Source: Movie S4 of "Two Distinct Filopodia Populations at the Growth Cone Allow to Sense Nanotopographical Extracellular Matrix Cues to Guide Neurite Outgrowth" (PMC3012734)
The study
The authors culture differentiated N1E-115 neuroblastoma cells (neuron-like) on laminin-coated surfaces, either flat coverslips ("plain") or nanopatterned arrays of parallel ridges ("line"), and compare how neurites grow and how their growth cones and filopodia behave.

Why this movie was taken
It is a high-resolution view of filopodia on the line substrate, with no drug treatment. Cells express Lifeact-GFP, which labels F-actin. The single panel is grey-scale and appears contrast-inverted, so darker should mean more Lifeact-GFP signal (inferred from the frames, not stated). The ridges are polyurethane acrylate, 350 nm wide and 350 nm high; the paper says it mainly used the 1:5 ridge-to-groove pattern (grooves about 1.75 µm), but the caption does not give the spacing. The line direction is not marked in the frames. Fluorescence time-lapse; the printed clock (minutes:seconds) runs from 00:00 to 29:30, 60 frames, so about 30 s apart. Scale bar 10 µm.

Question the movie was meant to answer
How do the growth cone and the filopodia on it and on the neurite shaft behave over time on the line substrate, and how is F-actin distributed among them?

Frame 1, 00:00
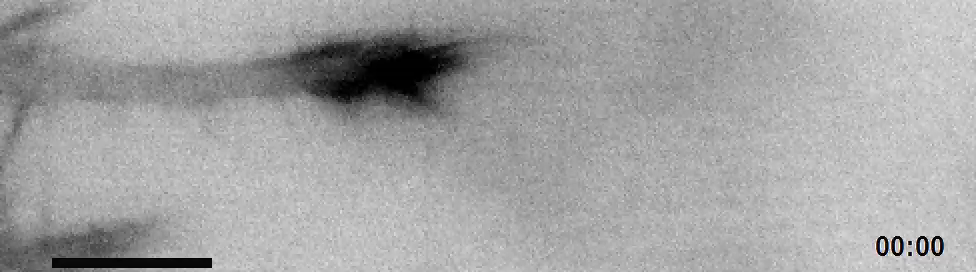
The neurite of a neuron-like N1E-115 cell ends in a growth cone, the motile tip that pulls on the laminin-coated surface and decides where the neurite goes. In growth cones generally, actin polymerizes at the leading edge and in the parallel bundles of filopodia, while myosin-driven retrograde flow carries filaments rearward. When integrins couple that flow to laminin, the tip can advance and microtubules consolidate the shaft behind it. Filopodia act as probes, and those that adhere can steer or anchor the neurite. Here the ridges offer them an anisotropic surface, and the movie asks whether filopodia on the cone and along the shaft behave differently on it.

At the start, F-actin is concentrated in the growth cone: Lifeact-GFP signal is intense over a compact, tapering body about 10 µm long, and weak in the shaft behind. The cone sends one faint, thin filopodium about 4–5 µm straight ahead, in line with the shaft, and short points project from its flank. The shaft carries few clear filopodia, though thin oblique processes lie near its proximal end. The neurite and its forward filopodium lie within about 5° of very faint, regular background stripes, which are probably the ridges; the tip therefore seems already aligned with them. The substrate ahead is still unoccupied, and one frame cannot show whether the cone is advancing.

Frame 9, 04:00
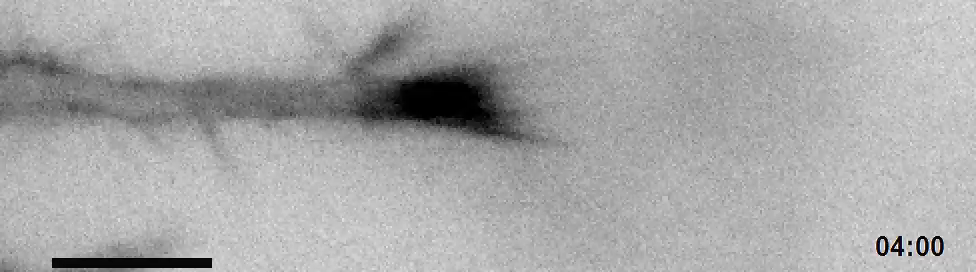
The growth cone has moved forward modestly, and its F-actin has first become more compact. The dense Lifeact-GFP front is about 3 µm further on in 4 min, while its rear edge moves up faster at first, shortening the core from about 10 to 7 µm by 02:30–03:00 before it lengthens again as the front pulls ahead. Actin assembly at the front with disassembly or contraction at the rear would explain this. The whole field shifts, but almost purely sideways, so the advance along the neurite is real.

The leading filopodia turn over quickly. The original forward one is gone by 01:30, replaced by a small fan; by 04:00 a single prominent filopodium remains, angled off the cone's opposite flank. Just behind the cone, a thick oblique protrusion emerges around 01:30–02:00 and persists as the core moves past it, perhaps becoming a shaft filopodium because it is adherent.

The main event in the shaft is a travelling pulse of F-actin. A dense patch appears on one margin near the proximal end at 02:00 and moves toward the cone, to mid-shaft by 03:00 and beyond by 03:30–04:00 while it spreads and fades, at roughly 5 µm/min. Actin waves of this kind run from the soma to the tip in young hippocampal neurons, at about 2–3 µm/min [PMC4805541]; successive zones of local assembly, rather than transport of old filaments, could produce it. A thin lateral filopodium about 4 µm long grows from the shaft by 03:30, in the zone the patch is crossing.

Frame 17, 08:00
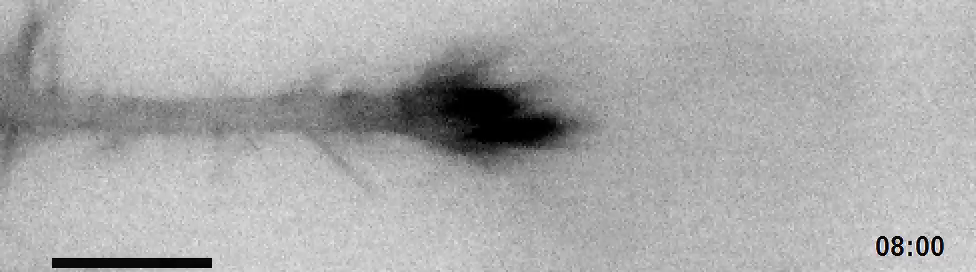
The growth cone keeps growing forward while splitting its F-actin into two prongs, one of which takes the lead. A cleft opens in the compact core by 04:30, the prongs are distinct by 05:30, and the prong at the base of the earlier angled filopodium is clearly ahead by 07:30. That filopodium fades as dense actin fills the region behind it, so it may have guided protrusion before being absorbed. By 08:00 the prongs partly rejoin, with the dense front about 4 µm further on.

The fading shaft patch reaches the neck of the cone at about 04:30–05:30, just as the dense core begins to enlarge again. Delivery of actin or of assembly factors by the wave could contribute, but one coincidence does not show it.

The thick oblique protrusion lengthens until about 05:30, then shortens and merges into a diffuse flank by 08:00; this weakens my earlier suggestion that it was becoming a stable shaft filopodium. A second thick protrusion on the opposite side of the cone's base is prominent at 06:30 and gone a minute later.

Along the shaft, a thin filopodium about 4–5 µm long is nearly perpendicular at 07:00–07:30 and points obliquely forward at 08:00. If it is the same one, it pivoted, suggesting a weakly anchored tip. Shaft filopodia thus keep probing behind the advancing cone while most F-actin stays in the cone.

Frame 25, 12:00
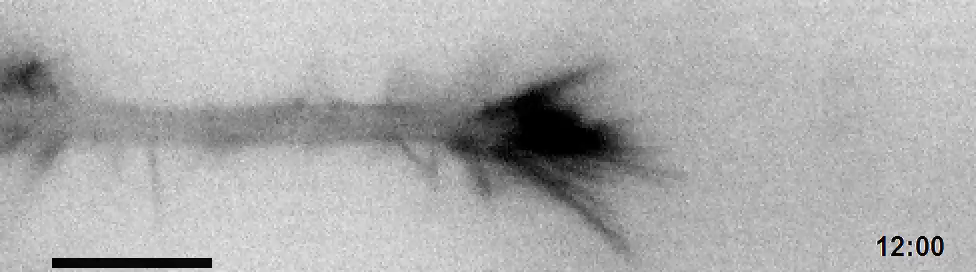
The growth cone switches from two-pronged extension to wide exploration, spreading a fan of F-actin-rich protrusions while its dense core moves forward about 3.5 µm. A cleft reopens by 09:30 between a flank prong and the leading prong, and a faint veil on the opposite flank condenses by 10:00 into a thick oblique bundle. By 11:30 the central F-actin has consolidated between these arms, suggesting that assembly fills in behind the leading prong.

The oblique bundle lengthens, thins and swings forward, from about 55° to 40° off the shaft axis, ending as a filopodium roughly 8 µm long. A veil retracting around a bundled actin core would probably give this shape. Because the background stripes run along the shaft, it is probably probing across the ridges.

Behind the cone, the shaft filopodium that had begun to pivot seems to swing on until it lies almost along the shaft at 08:30, and a short dense clump stands at about that place by 09:00; folding and collapse is a likely reading, replacement another. Short filopodia remain on the cone's trailing flank, one sharply bent by 12:00. A second, more proximal shaft filopodium is present by 08:30, shifts 1–2 µm distally by 10:00 and then recurs at nearly the same site until 12:00, varying in length and angle, perhaps from a lasting nucleation or adhesion site.

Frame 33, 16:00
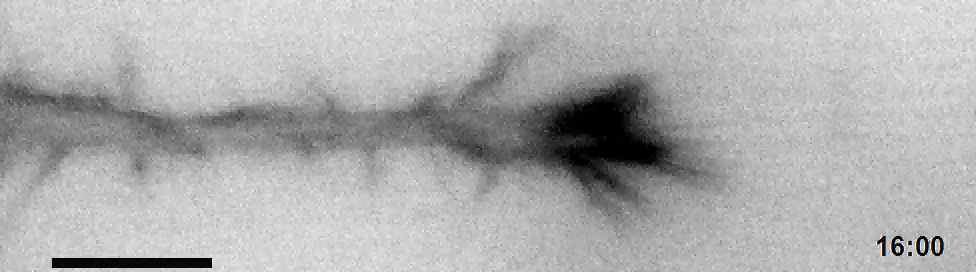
The growth cone keeps advancing while reorganizing its exploratory arms: its dense F-actin front moves about 3 µm, and the core separates into prongs. The leading prong narrows and extends ahead by 14:30; by 15:30 clefts divide the core into three bundles, and two dominate at 16:00. Uneven actin assembly with local disassembly would explain this.

The long oblique bundle fades and is gone by 13:30. A rearward-pointing process and then a veil appear on that flank, breaking into short filopodia; new growth or backward sweeping of the old bundle could explain them.

On the opposite flank, a filopodium present by 13:30 persists, pivots and reaches about 8 µm. Its base stays put as the core moves ahead, so this cone filopodium is probably being left on the shaft.

A second pulse of F-actin sets out along the shaft. From 15:00 the dense proximal patch sends a strand along one margin, and by 15:30 a dense patch lies about a quarter of the way along the visible neurite, moving distally to near mid-shaft at 16:00. This repeats the early shaft wave. Margins strengthen on both sides and short filopodia stud them by 16:00, as if the passing wave switched on local protrusion; in hippocampal neurons such waves carry filopodia and lamellipodia out from the shaft [PMC4805541].

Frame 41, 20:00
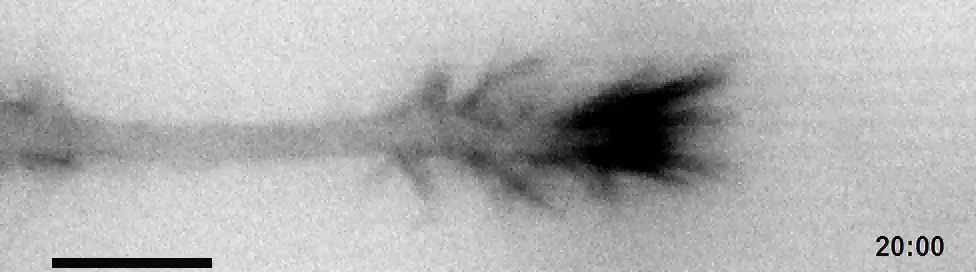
The F-actin wave crosses the rest of the shaft and reaches the neck of the growth cone, while the cone mostly reshapes its front. The marginal patch is beyond mid-shaft at 16:30 and close behind the cone by 17:30–18:00, moving at roughly 7 µm/min. A dense focus already sits at the neck by 17:00, and as the patch arrives several foci build there and disperse by 19:30; oblique processes flank this region at 20:00. Accumulation of wave actin, local nucleation or contractile gathering could make them. Behind the wave the mid-shaft loses its marginal F-actin and filopodia and is smooth by 20:00, so the earlier studding marked its passage.

At the front there is little net advance: assembly shifts from one prong to the other. The prong that led at 16:00 shortens its dense portion, though its tip filopodium holds roughly its reach. The opposite prong extends about 5 µm to draw level by 19:30. The concave edge between them, still clear at 18:30, then fills with F-actin bearing short forward filopodia. The densest part of the core enlarges by nearly half between 18:00 and 20:00, after the wave arrives. In hippocampal neurons arriving waves transiently enlarge the growth cone [PMC5741660], so the wave may have fed this, though timing is the only evidence.

The persistent filopodium on that prong's flank stays near its original site, shortening around 18:00–18:30 before a similar process is longer again, which supports its being left on the shaft.

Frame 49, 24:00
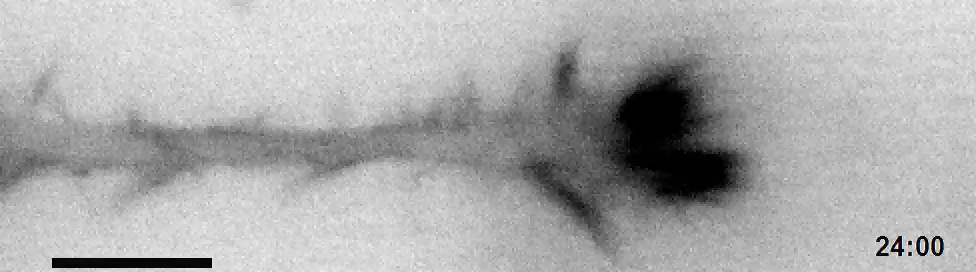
The growth cone switches leading prong again, then splits. Until about 22:00 its F-actin core stays blunt and compact and loses its forward filopodia. From 22:30 the front slants as the formerly trailing prong takes the lead, and by 23:00 a cleft separates two dense lobes. That prong's dense front ends about 4 µm further on. Uneven assembly and local disassembly or contraction probably produce this.

Behind the leading lobe, several splayed filopodia give way to a dense veil at 23:30, then to one thick oblique bundle about 6 µm long. This resembles the earlier veil-to-bundle change, probably retraction around bundled actin. On the opposite flank, a dense oblique process persists near the long-lived filopodium's site until about 22:00 and then breaks up, so it outlasted most filopodia but was not left stably on the shaft.

The smooth mid-shaft regains marginal F-actin and filopodia, first near the proximal patch (21:30–22:30) and along much of its length by 24:00. Some filopodia reach about 5 µm at 23:30, and several later point rearward. Unlike the two earlier pulses, this rise shows no patch moving steadily toward the cone; F-actin strengthens at several places within a frame or two, so separate local nucleation fits at least as well as a third wave.

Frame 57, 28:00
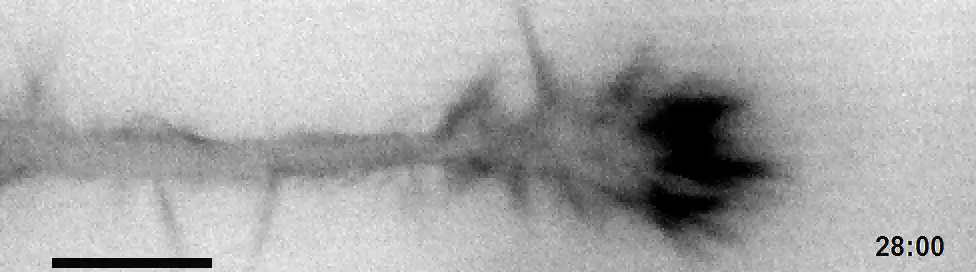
The growth cone broadens and divides its F-actin among three dense lobes, with little advance: the leading tip moves about 2 µm. The two lobes stay cleft until 26:00, while the trailing one narrows and points outward. By 26:30 their bases are joining, leaving a concave front, so assembly or regathering of filaments probably bridges them.

The oblique bundle on the leading lobe's flank thins from 24:30 but stays dense at 25:00, and a band lies along the cone margin by 25:30. Splayed filopodia and dense F-actin then appear there, forming the third lobe by 28:00. The bundle may have been absorbed and seeded this lobe.

On the opposite flank, a filopodium lengthens beyond 5 µm and tilts rearward by 26:00 as the core moves past, then stands nearly perpendicular again by 28:00. Its base hardly moves, so it is probably pivoting about an anchored root. Behind it, a veiled fan condenses into a thick oblique bundle, again suggesting retraction around bundled actin.

The mid-shaft loses most marginal filopodia but keeps a few long, thin ones; one apparently pivots from rearward to forward. A third actin wave remains unproven: one dense mid-shaft patch at 25:00 fades by 26:00, and no continuous front is seen reaching the cone.

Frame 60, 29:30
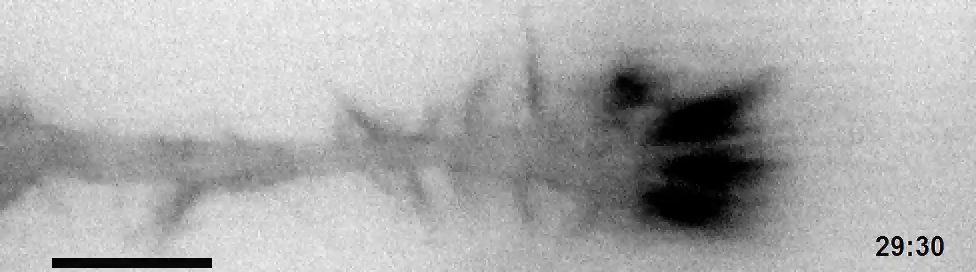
The growth cone stays in place while redistributing its F-actin: the dense front barely advances in 90 s, and the core resolves into three wedges pointing roughly along the neurite. The lobe on the flank with the long filopodium extends about 2 µm to draw nearly level, and a cleft opens between it and the middle lobe. On its outer side, an oblique bundle present at 28:30 loses its distal part as F-actin gathers at its base into a compact focus, probably by retraction and contractile gathering, though local nucleation could contribute.

That flank's long filopodium persists near its site, while the thick bundle behind it thins and fades. Nearer the soma, new oblique processes appear at the cone's neck. A mid-shaft filopodium gives way to an oblique process whose base appears to shift several µm rearward; rearward actin transport is possible, but so is replacement.

Over the whole movie, most F-actin remains in the cone, while filopodia there and on the shaft keep turning over.

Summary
The growth cone assembles F-actin into dense prongs that lead, stall and merge, and the neurite follows the ridges. In growth cones generally, integrin–laminin coupling lets assembly and retrograde flow produce advance; this movie shows only where F-actin lies. From 00:00 to 29:30 the dense front moves about 19 µm (about 20 µm after allowing for backward field drift), roughly two-thirds of it by 16:00. Relative to the background stripes, which are probably the ridges, it shifts sideways by less than about 1 µm. The cone reshapes its front by repeated clefting and refilling: two prongs at 05:30–08:00, three bundles at 15:30, a bridged front by 20:00, two lobes from 23:00 and three wedges at 29:30. Veils condense into oblique bundles at 10:00 and 23:30–24:00, probably by retraction around bundled actin. Twice, at 02:00–05:00 and 15:00–18:00, a pulse of F-actin travels along the shaft to the cone's neck; after the second, studded shaft margins become smooth (20:00). Filopodia return by 24:00 without a clear wave and are sparser by 28:00. Several pivot or disappear, so few become lasting structures.

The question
The movie answers partly. F-actin distribution is clear: the cone holds most of it throughout, concentrated in prongs, while the shaft has weaker marginal signal and mostly thin, faint filopodia, except when a pulse passes. The dense prongs point mainly along the neurite, which lies within about 5° of the stripes, whereas many flank and shaft filopodia project obliquely or across them. Those filopodia appear, pivot and vanish within minutes, although some persist longer or recur at one site (08:30–12:00; 13:30 to about 22:00). Companion movie S3 shows this same cone beside one on a plain surface, whose filopodia radiate around the cone and line the shaft, and whose neurite collapses. One cell on each surface cannot prove that ridges cause the difference, and 30 s sampling leaves individual filopodia hard to follow.

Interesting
First, the shaft pulses behave like the actin waves of young hippocampal neurons, which run from soma to tip at about 2–3 µm/min and precede growth spurts [PMC4805541], although another study finds no boost to outgrowth [PMC5741660]. Here they move at roughly 5–7 µm/min, the dense core enlarges after each arrives, and no acceleration of the front is evident. I am fairly sure of the movement and unsure of its role. Faster imaging with a membrane marker, and Arp2/3 or formin inhibition, would test it.

Second, the cone slows as it broadens: its dense region is about 4 µm across at 00:00 and about 9 µm at 29:30, while advance falls from about 0.8 µm/min before 16:00 to 0.4 after. Competing prongs may divide assembly or traction. I am moderately sure of the association, not the cause; traction measurements across many cones would test it.

Third, do ridges channel actin into lanes? The three wedges at 29:30 lie about 2–2.8 µm apart, but the visible stripes repeat about every 1.5 µm, so the spacings do not match simply. That weakens the idea, though not alignment itself. Stripe spacing also differs from the 2.1 µm of the 1:5 pattern; this may be a different pattern or a scale error, because S3's bar, if it applies to this cell, would shrink every distance here by about a third. Imaging ridges alongside Lifeact at known pitch would settle it.

